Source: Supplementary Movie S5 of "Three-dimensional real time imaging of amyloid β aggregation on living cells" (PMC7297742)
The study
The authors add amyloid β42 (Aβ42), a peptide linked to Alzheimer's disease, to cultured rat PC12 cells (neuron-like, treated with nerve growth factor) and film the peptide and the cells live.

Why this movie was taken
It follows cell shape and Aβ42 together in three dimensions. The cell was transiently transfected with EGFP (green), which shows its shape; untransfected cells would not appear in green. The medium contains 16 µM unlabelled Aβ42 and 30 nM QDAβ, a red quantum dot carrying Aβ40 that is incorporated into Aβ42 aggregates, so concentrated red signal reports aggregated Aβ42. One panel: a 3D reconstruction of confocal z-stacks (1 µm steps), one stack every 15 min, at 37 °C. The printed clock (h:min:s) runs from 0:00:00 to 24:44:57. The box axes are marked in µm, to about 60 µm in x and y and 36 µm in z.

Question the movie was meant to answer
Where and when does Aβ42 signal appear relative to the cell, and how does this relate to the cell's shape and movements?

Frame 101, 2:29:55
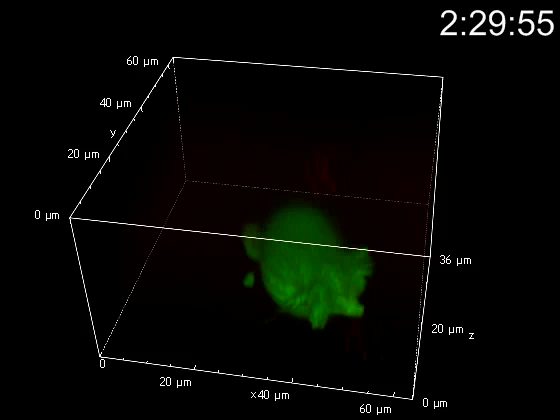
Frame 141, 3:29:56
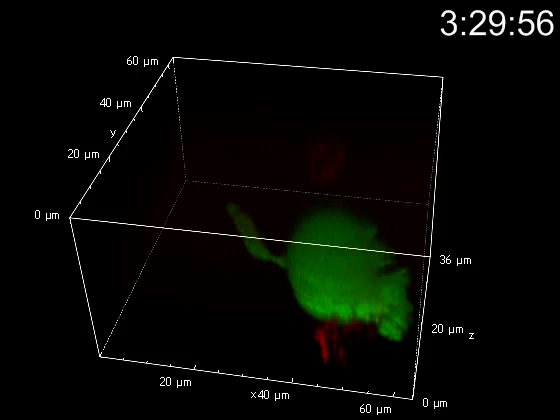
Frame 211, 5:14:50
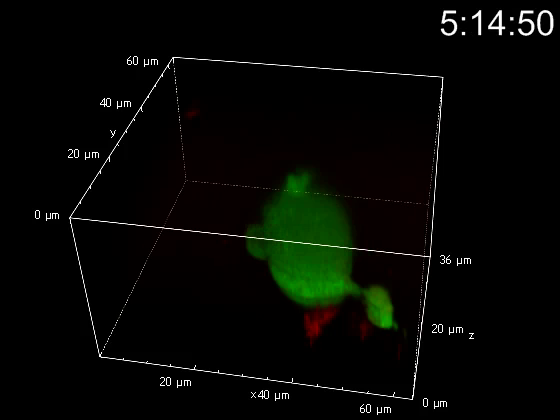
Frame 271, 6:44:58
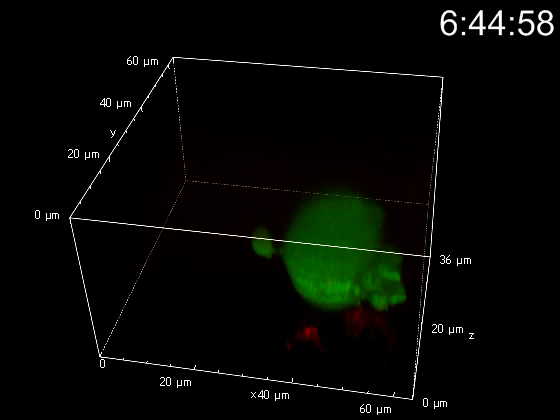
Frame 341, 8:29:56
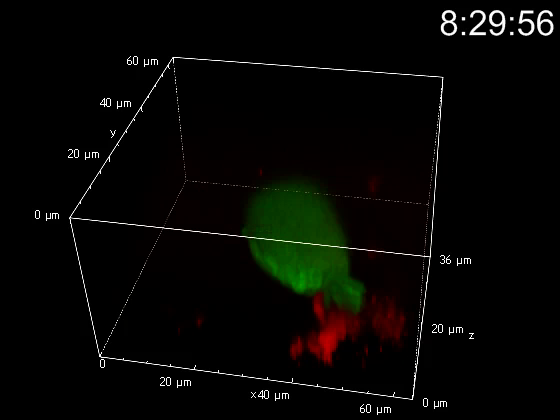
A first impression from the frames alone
A rear bulb stays at nearly one place for over five hours while the soma shuttles, and its loss comes just before the final retreat and rounding. Seen: from 2:30 to about 7:45 the bulb stays within roughly 2-3 µm of one spot in this view (read by eye), apart from a brief rearward extension around 3:30. Meanwhile the soma advances, reverses by 5:15 and advances again by 6:45, and the link between them alternates between a broad lamella and a thin stalk. By 8:30 the bulb is no longer separate, the soma has jumped about 11 µm toward that side, and by 9:30 the cell is round. Established: long-lived adhesions can anchor a process and bear contractile force. Inference: the bulb may be a persistent mechanical anchor that lets the cell reverse without re-polarising from nothing. Loss of this two-ended anchorage, rather than a gradual failure of the front, may be the switch to rounding. Earlier notes call the bulb a foothold for single pulls, but not one fixed site used throughout the migratory phase.

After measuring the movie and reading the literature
Cell collapses onto its rear foothold, then rounds
In one filmed nerve-like cell, a swollen foot at the back stayed within about 1.5 µm of one spot at 22 of 24 time points over nearly six hours while the cell body moved to and fro; the body then jumped back, absorbed the foot, and rounded up over the same spot.

The evidence is one cell and one rounding event, with no adhesion or force marker, no Aβ-free EGFP control and a frame every 15 min. Cause and anchorage are therefore untested.

The first reader saw a swelling at the rear of a PC12 cell that hardly moved while the cell body travelled to and fro, and proposed that losing this anchor switches the cell to rounding. The observation is real. Movie S4 is a top view of the same cell and removes perspective. At 22 of 24 time points from 2:30 to 8:15 the bulb stayed within 1.5 µm of one spot (median 0.9). The soma's median was 3.2 µm and the front lobe's 5.4 µm. One exception is a true rearward stretch at 4:15, the other a tracking error. The soma sat 17-30 µm from the site, then jumped 12 µm back between 8:15 and 8:30.

The trigger reading does not fit. The soma moved toward the rear and absorbed the bulb, while the rear foot was still pointed and 4-5 µm farther back at 8:30 and 8:45. A released rear would recoil forward. The rear did pull in by 9:00, and the cell was round by 9:30, so loss of both ends before rounding remains possible. The round cell stayed centred 1.15 µm from the old bulb site.

The movie holds one internal control. Two soma jumps exceeded 10 µm; each swallowed the bulb it moved toward, and only one of the two led to rounding.

Did the front let go first? A shard left where the front tip had been suggests so. Against this, the front tip withdrew only about 5 µm in that step, two earlier front retractions of 5-6 µm brought no retreat (tip positions), the front kept ruffling, and the shard was not in place by 9:30. An active jump into the rear bulb, mirroring the 2:30 jump, explains the step nearly as well. I hold the rear-foothold account at about 70% and front release as cause at about 45%.

No other cell repeats the motif (0 of 3 movies). The paper's passages that I read and Fig. 4, its only figure of this cell, do not report it. The nearest paper opened, PMC3062553, describes transient rear bulbs in migrating neurons. What is left as new is the long life of one such site in one cell and the rounding over it, which is of modest interest.

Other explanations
1. Reader's version, rear anchor lost first and triggering the retreat: about 7%. For: the bulb vanishes at the same step as the jump. Against: the soma moves toward the rear and the rear tip is extended after the jump. The milder form, loss of both ends precedes rounding, fits: the rear foot also pulled in at 8:45-9:00. The order front-then-rear is suggested, not proven.
2. An active saltatory soma translocation into the rear bulb, the mirror image of the 2:30 jump into the front bulb, with no front release needed: compatible with the best explanation's rear hold, about 30% as the driver. For: similar size (13.5 and 11.9 µm), front tip moves less than soma. Against: shard and the front's lowest position.
3. A general contraction or de-adhesion programme (Aβ toxicity, phototoxicity, pre-mitotic rounding) as sole account, with no role for the rear site: about 18%. For: both ends withdraw within an hour, and cells in S3 and S7 also round. Against: rear elongates while soma retreats; no division was seen in the sampled frames.
4. Passive cytoplasm swelling with no grip: about 4%. Against: constancy against 10 µm soma excursions.
5. Perspective artefact or serial replacement of bulbs between frames: about 1%. S4 removes perspective; replacement at one place within 15 min is not strictly excluded.

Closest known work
Nearest: PMC3062553 (passages opened). Migrating SVZa neurons show 'bulbs of membrane and cytosol at the cell rear', transient and usually resolving quickly; dynamin inhibition makes trailing tails more common and shifts adhesion proteins rearward. Same: a rear bulb linked to delayed substrate release. Left as new: one site lasting about 6 h in one PC12 cell with Aβ, with soma reversals and final rounding over it.
PMC7490296 (passages opened): review of forces in neuronal migration, bipolar cells, saltatory soma translocation, reduced adhesion at the cell body. The passages read do not describe return to a fixed rear bulb.
PMC3648797 (passages opened): OPC soma swells at its front before saltatory movement; no fixed rear bulb in passages read.
PMC7463699 (abstract opening only): FAK and stabilization of the cell rear in fibroblasts.
PMC10014943 (abstract opening only): model of migration patterns with Rac, Rho and paxillin.
PMC7297742 is the source.

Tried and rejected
First bulb tracking by area centroid smeared over the stalk; replaced by the thickest-point measure. A check returned no output and was not used. The 5:00 tracking error was left in the statistics. One of two speck boxes was contaminated by later red signal and ignored. Front-tip positions come from a check and were projected by hand, not by a new script; they weakened my first claim that front release caused the jump. The shard's shift by 9:30 also speaks against it as a substrate-fixed remnant. EGFP saturation is at most 1.3% of pixels in the eight frames checked; projected soma area includes glare. Whether Aβ deposits cause release was not tested. Eight searches found no report of this behaviour in PC12 cells.

